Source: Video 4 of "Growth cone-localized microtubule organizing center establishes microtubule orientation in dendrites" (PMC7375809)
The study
The authors film microtubules in PVD, a branched, non-ciliated sensory neuron of living C. elegans larvae, while its first neurites grow out, and test what motor proteins and microtubule nucleation factors do there.

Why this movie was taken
It shows the outgrowing anterior dendrite of an unc-116(e2310) mutant, which is defective in the kinesin-1 motor. EBP-2, an EB1 protein that tracks growing microtubule plus ends, is tagged with GFP at its own gene, so moving spots (comets) mark growing ends; cells outside PVD can carry signal too. Single panel, grey scale, apparently inverted (signal dark). A drawn black line outlines the neuron; labels mark the dendritic tip (left), dendrite and soma (right). Anaesthetised L2 larva, spinning-disk microscope, 100x objective. The methods give 200 ms between images for EBP-2::GFP; the printed clock runs from 0.0 to 30.0 s. No scale bar is visible.

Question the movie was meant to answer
In this mutant, where in the outgrowing dendrite and soma do EBP-2 comets appear, and in which direction do they travel?

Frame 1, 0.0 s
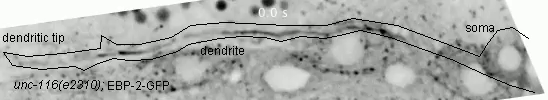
The PVD neuron is extending its anterior dendrite away from the soma, and microtubules inside it serve as both scaffold and track for motor-driven transport. EBP-2 binds the GTP-rich cap of a growing microtubule, so each comet marks a polymerising plus end, and its direction of travel reveals the polarity of that microtubule. Mature anterior PVD dendrites are known from other work to hold minus-end-out microtubules, whose plus ends grow toward the soma, and growing ones carry a nucleating centre on vesicles near the advancing tip (PMC9714909). In other C. elegans neurons, unc-116(e2310) dendrites become plus-end-out (PMC3591006). Kinesin-1 walks toward plus ends and could help position that centre or slide microtubules, so this mutant tests whether polarity in the outgrowing dendrite depends on it.

At the start, EBP-2 is concentrated in elongated streaks along the shaft: two in file toward the distal end, the leading one smaller, a long one midway and a denser group at the bend nearer the soma. The last stretch before the tip is nearly empty, with no obvious cluster of growing ends. The soma holds small puncta around a pale nucleus that excludes EBP-2. Puncta outside the outline probably belong to neighbouring tissue, such as epidermis. A streak may be several overlapping comets or EBP-2 along a bundle, and one frame cannot give direction.

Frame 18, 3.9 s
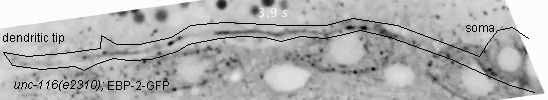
Microtubules in this mutant dendrite are growing away from the soma, so the ones marked here are plus-end-out, opposite to the predominant polarity of a mature wild-type anterior dendrite. Both distal comets, the head of the midway streak, a smaller comet between them and the dense group at the bend all advance tipward, and I see no clear comet running toward the soma. The midway streak sharpens into a strong leading head with a fading tail, as expected when EBP-2 loads at the growing end and leaves the older lattice behind it, although overlapping ends may lengthen the tail.

The two distal comets run quickly for about 3 s and then slow sharply together, yet both keep an EBP-2 head, so their microtubules have slowed rather than stopped. That they slow together hints at a shared local limit, such as a barrier or less free tubulin, but this is a guess. Near the tip only a faint spot drifts a little tipward, with no burst suggesting a nucleating centre. Without normal kinesin-1, such a centre may fail to reach the tip, leaving the shaft to be filled from nearer the soma. Somatic puncta show no consistent direction, although one brightens low in the soma on the dendrite side from about 3.3 s.

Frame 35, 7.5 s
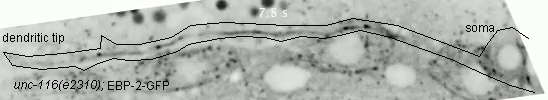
Plus ends keep growing away from the soma, and replacements come from behind, on the soma side of the bend. The small comet distal to the midway streak runs steadily tipward and stays sharp, so its microtubule is still polymerising. The front of the midway streak dims to a thin line but does not stop: it advances about two-thirds of a nuclear diameter, faster than the small comet ahead of it, while the body of the streak stays behind. Its growing end therefore probably carries a smaller EBP-2 cap, and the part left behind is more like EBP-2 on a bundle. At the bend, comets shift tipward as others appear behind them. The two distal spots now barely advance, and the tip still shows no burst of comets.

In the soma, one comet runs along the cell edge toward the dendrite base and fades or leaves focus there, while its neighbours stay almost still. On the far side of the nucleus, one comet moves along the nuclear edge as another, newly bright at the soma border, moves the opposite way. Somatic polarity therefore looks mixed, whereas the shaft remains plus-end-out, with no clear comet growing toward the soma.

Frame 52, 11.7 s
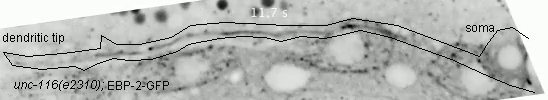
Plus ends in the shaft keep growing away from the soma, and growth differs from one end to the next. Near the proximal bend, the leading comet fades early in the interval. The one behind it advances tipward to where the first had been, closely accompanied by another, so the two end as a tight elongated pair. This probably reflects neighbouring microtubules growing side by side in a bundle, though rescue of a stalled end could look similar. The group nearer the soma blurs into a weak streak, as if its ends were losing their EBP-2-rich caps.

The small comet distal to the midway streak still moves tipward, but more slowly than at first. The dim front of the midway streak also advances, well clear of the streak's stationary body, so that microtubule is still growing. Of the two distal ends, the leading one disappears at about 10 s without reaching the tip, as expected from cap loss; the other halts and loses its bright head, leaving the blunt end of a streak. A faint spot close to the tip edges tipward, but there is no burst there and no soma-directed comet.

At the far soma edge, a bright EBP-2 body moves up from the lower border until about 9.6 s, then from 10.5 s a spot runs back down the same edge, so growing ends there appear to travel both ways.

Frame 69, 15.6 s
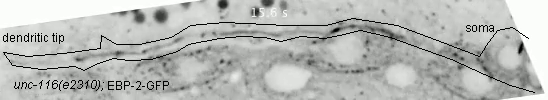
Two plus ends that had faded regain their EBP-2 and grow on tipward, so losing a sharp head did not mean the end of growth. The distal streak that had halted extends a faint head again just before this interval; by 13.2 s it is a distinct spot well beyond the stalling point, and by 15.6 s it is strong and has reached the place where the earlier leading comet died. It is probably the same end growing after a pause, although another microtubule in the same bundle would look alike. One such comet is not the burst expected of a nucleating centre.

The front of the midway streak brightens into a strong head between about 12 and 14.5 s while moving steadily tipward, so the end that had run on dimly has rebuilt a large cap. The small comet ahead of it dims and slows but persists. A separate spot between it and the distal comet stays nearly still. At the proximal bend, the paired ends dim, then a strong head reappears slightly tipward, and the blurred group behind it brightens again, probably through renewed growth or return to focus. I see no clear soma-directed comet.

At 14.7 s a very intense body appears at the far soma edge, elongates and shifts a short way along it. It is too strong for a typical single comet, perhaps clustered ends or material entering focus.

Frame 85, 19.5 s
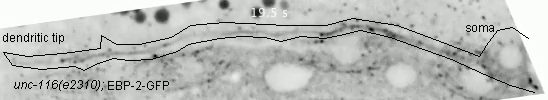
Plus ends keep growing tipward in this mutant dendrite, now including its distal stretch. The distal-most comet advances steadily throughout, pushing the plus-end-out array closer to the tip, and from about 16.8 s a second end is visible just behind it. Farther back, the small comet that had dimmed sharpens again, speeds up tipward until about 18 s and is then lost, so one growth episode followed since the start lasted about 18 s with a slow phase in the middle. The front that left the midway streak also runs on tipward behind it. The strong head at the proximal bend advances until about 18.3 s, then stalls and weakens, while comets behind it remain bright. I see no clear soma-directed comet and no burst near the tip.

In the soma, two puncta above the nucleus drift slowly apart, one toward the dendrite side and one away, supporting mixed polarity there. The intense body at the far edge stretches along the edge and fades by about 17 s. Its short shift is comet-like in speed, so a cluster of growing ends and material crossing focus both remain possible. From about 18 s, bright puncta appear at the lower far edge, two by the end; their origin is unclear.

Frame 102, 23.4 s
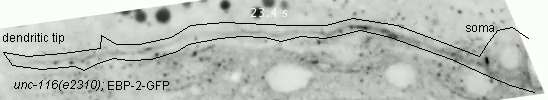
The mutant's dendritic microtubules keep adding plus ends tipward, some in long runs and others in short bouts. At the proximal bend, one EBP-2 comet sharpens and advances away from the soma until about 21.8 s, then slows and lengthens. The former leading head farther along stays put and fades, probably through cap loss, so ends behind it now lead the proximal array. The end that left the midway streak keeps running tipward through the interval, covering almost a nuclear diameter, although it stays dim. The distal-most comet still advances, while the second spot behind it becomes distinct and creeps the same way. I see no clear soma-directed comet and no burst at the tip.

In the soma, the two puncta above the nucleus keep separating around it, strengthening the case for mixed polarity there; the dendrite-side one is nearly gone by the end. The intense body at the lower far edge shifts inward along the edge from about 19.5 s, elongates and fades by 21.6 s. A similar body appears abruptly near the dendrite base at 23.1 s, with no visible path from the first. Both could be clusters of growing ends or bright material crossing focus.

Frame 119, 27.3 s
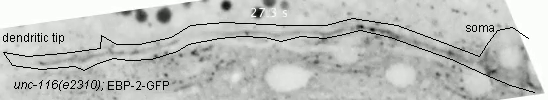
Most of the mutant's microtubules keep growing away from the soma, but one faint end now appears to grow the other way. From about 24.6 s a weak, elongated EBP-2 spot forms in the distal half of the shaft, just soma-side of a tipward comet, and moves steadily toward the soma at a speed like that of the tipward comets. It is the best candidate so far for a minus-end-out microtubule in this dendrite; faint lattice label shifting along a bundle is an alternative.

The distal-most comet closes about a quarter of its remaining distance to the outlined tip, so its microtubule keeps its growing cap. The spot behind it hardly moves and fades by about 26.4 s, probably through cap loss. The end that came from the midway streak sharpens again around 25 s, moves tipward and is nearly lost by 27 s, after a run of about five nuclear diameters since the start. At the proximal bend, a strong comet advances tipward behind a weaker end, leaving two separate heads. I see no burst at the tip.

In the soma, the intense body near the dendrite base lengthens and shifts up the cell edge, then fades to a thin arc by 25.2 s as another appears below the nucleus, stretches and fades. This recurrence makes passive passage through focus less certain; brief EBP-2 accumulation on growing bundles or one mobile object is possible. None establishes polarity.

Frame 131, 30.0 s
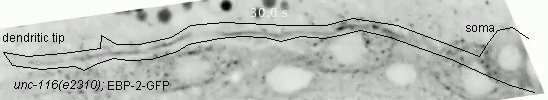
The mutant's plus-end-out array is still growing tipward as the movie ends. At the proximal bend, the leading EBP-2 comet runs steadily away from the soma and draws out a long tail, while the end just behind it fades by about 28.2 s, probably through cap loss or by merging into that tail. A blurred group nearer the soma then yields a distinct head by 30.0 s. New ends thus keep arising at the bend, but almost none can be followed from the soma itself; the stretch between them holds mostly stationary puncta.

The faint soma-directed spot in the distal half of the shaft keeps moving toward the soma until about 28.5 s and then fades. The distal-most comet advances toward the tip until about 29.4 s, then is nearly lost. Surrounding tissue changes abruptly in the last two images, so a focus shift may explain this as well as cap loss. What remains of the midway streak has no head, and somatic puncta give no clear direction.

Across 30 s all the strong dendritic comets ran tipward, one faint spot ran toward the soma, and no burst appeared at the tip. This fits a role for kinesin-1 in establishing minus-end-out polarity, probably by positioning a distal nucleating centre, which EBP-2 alone cannot show.

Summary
EBP-2 binds the cap of a growing microtubule, so a comet's direction reveals that microtubule's polarity. Mature wild-type anterior PVD dendrites are known from other work to hold minus-end-out microtubules, whose plus ends grow toward the soma (PMC9714909). In this unc-116 mutant, every strong dendritic comet grew tipward. Two distal ends ran fast for about 3 s and then slowed; the leading one vanished at about 10 s, while the other stalled, probably resumed near 11.4 s and approached the tip until about 29.4 s, when it was nearly lost through cap loss or a focus change. A small comet farther back could be followed from 0.5 to about 18 s. The front of the midway streak left its stationary body behind and ran tipward until about 27 s, some five nuclear diameters, dimming and brightening on the way. At the bend nearer the soma, ends repeatedly advanced, stalled and were succeeded by others from behind, through 30 s. Growth in the distal half was therefore long-lived, with pauses, and shorter for many ends at the bend. One faint spot moved toward the soma at 24.6 to 28.5 s. Somatic puncta moved in mixed directions.

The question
Comets appear along the shaft, most densely at the soma-side bend, and they travel almost entirely away from the soma, so most of these microtubules are plus-end-out. The exception is one weak soma-directed spot in the distal half, from 24.6 s. The last stretch before the tip has only faint spots that edge tipward, until one comet grows toward it, at 15.6 s and closer at 23.4 s; there is no burst near the tip. Between the bend and the soma almost no comet can be followed, so a somatic source is not shown directly. The soma holds puncta and intense bodies around the nucleus that move along its edges in both directions. The movie answers direction clearly for the dendrite, but only partly for the soma. In the study's wild-type film, by contrast, many comets start near the tip, running both ways, and many run toward the soma along the shaft. Faint or out-of-focus comets could be missed, and one animal of each kind cannot by itself show that kinesin-1 loss is the cause.

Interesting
1. Growing ends recur at the soma-side bend (7.5, 15.6, 23.4 and 30.0 s), where most first become trackable. This could be a site of rescue, nucleation or bundling; comets arriving from the soma out of focus are an alternative. Recurrence is fairly certain, mechanism is not. Label γ-tubulin or the minus-end protein PTRN-1 alongside EBP-2, and make kymographs across animals.

2. Intense bodies appear abruptly in the soma (about 6.6, 14.7, 19.5, 23.1 and 25.2 s). Several move a short way along the cell edge, then they stretch and fade, most within about 2 s. They could be clusters of growing ends, EBP-2 on bundles, or objects crossing focus. Their presence is certain, their identity uncertain. The authors mark a nucleating site in the soma in another unc-116 film, which would suit clustered ends. Fast z-stacks with a PVD membrane marker and labelled tubulin would test this, with an empty-channel control for autofluorescence.

3. One faint spot travels toward the soma at 24.6 to 28.5 s. It may be a rare minus-end-out microtubule left because e2310 is only a partial loss of function (PMC3591006), or label shifting along a bundle. Its movement is fairly certain, its identity as a comet moderate. Longer films with PVD-specific EBP-2, comparing alleles and wild-type, would show how often such ends occur.

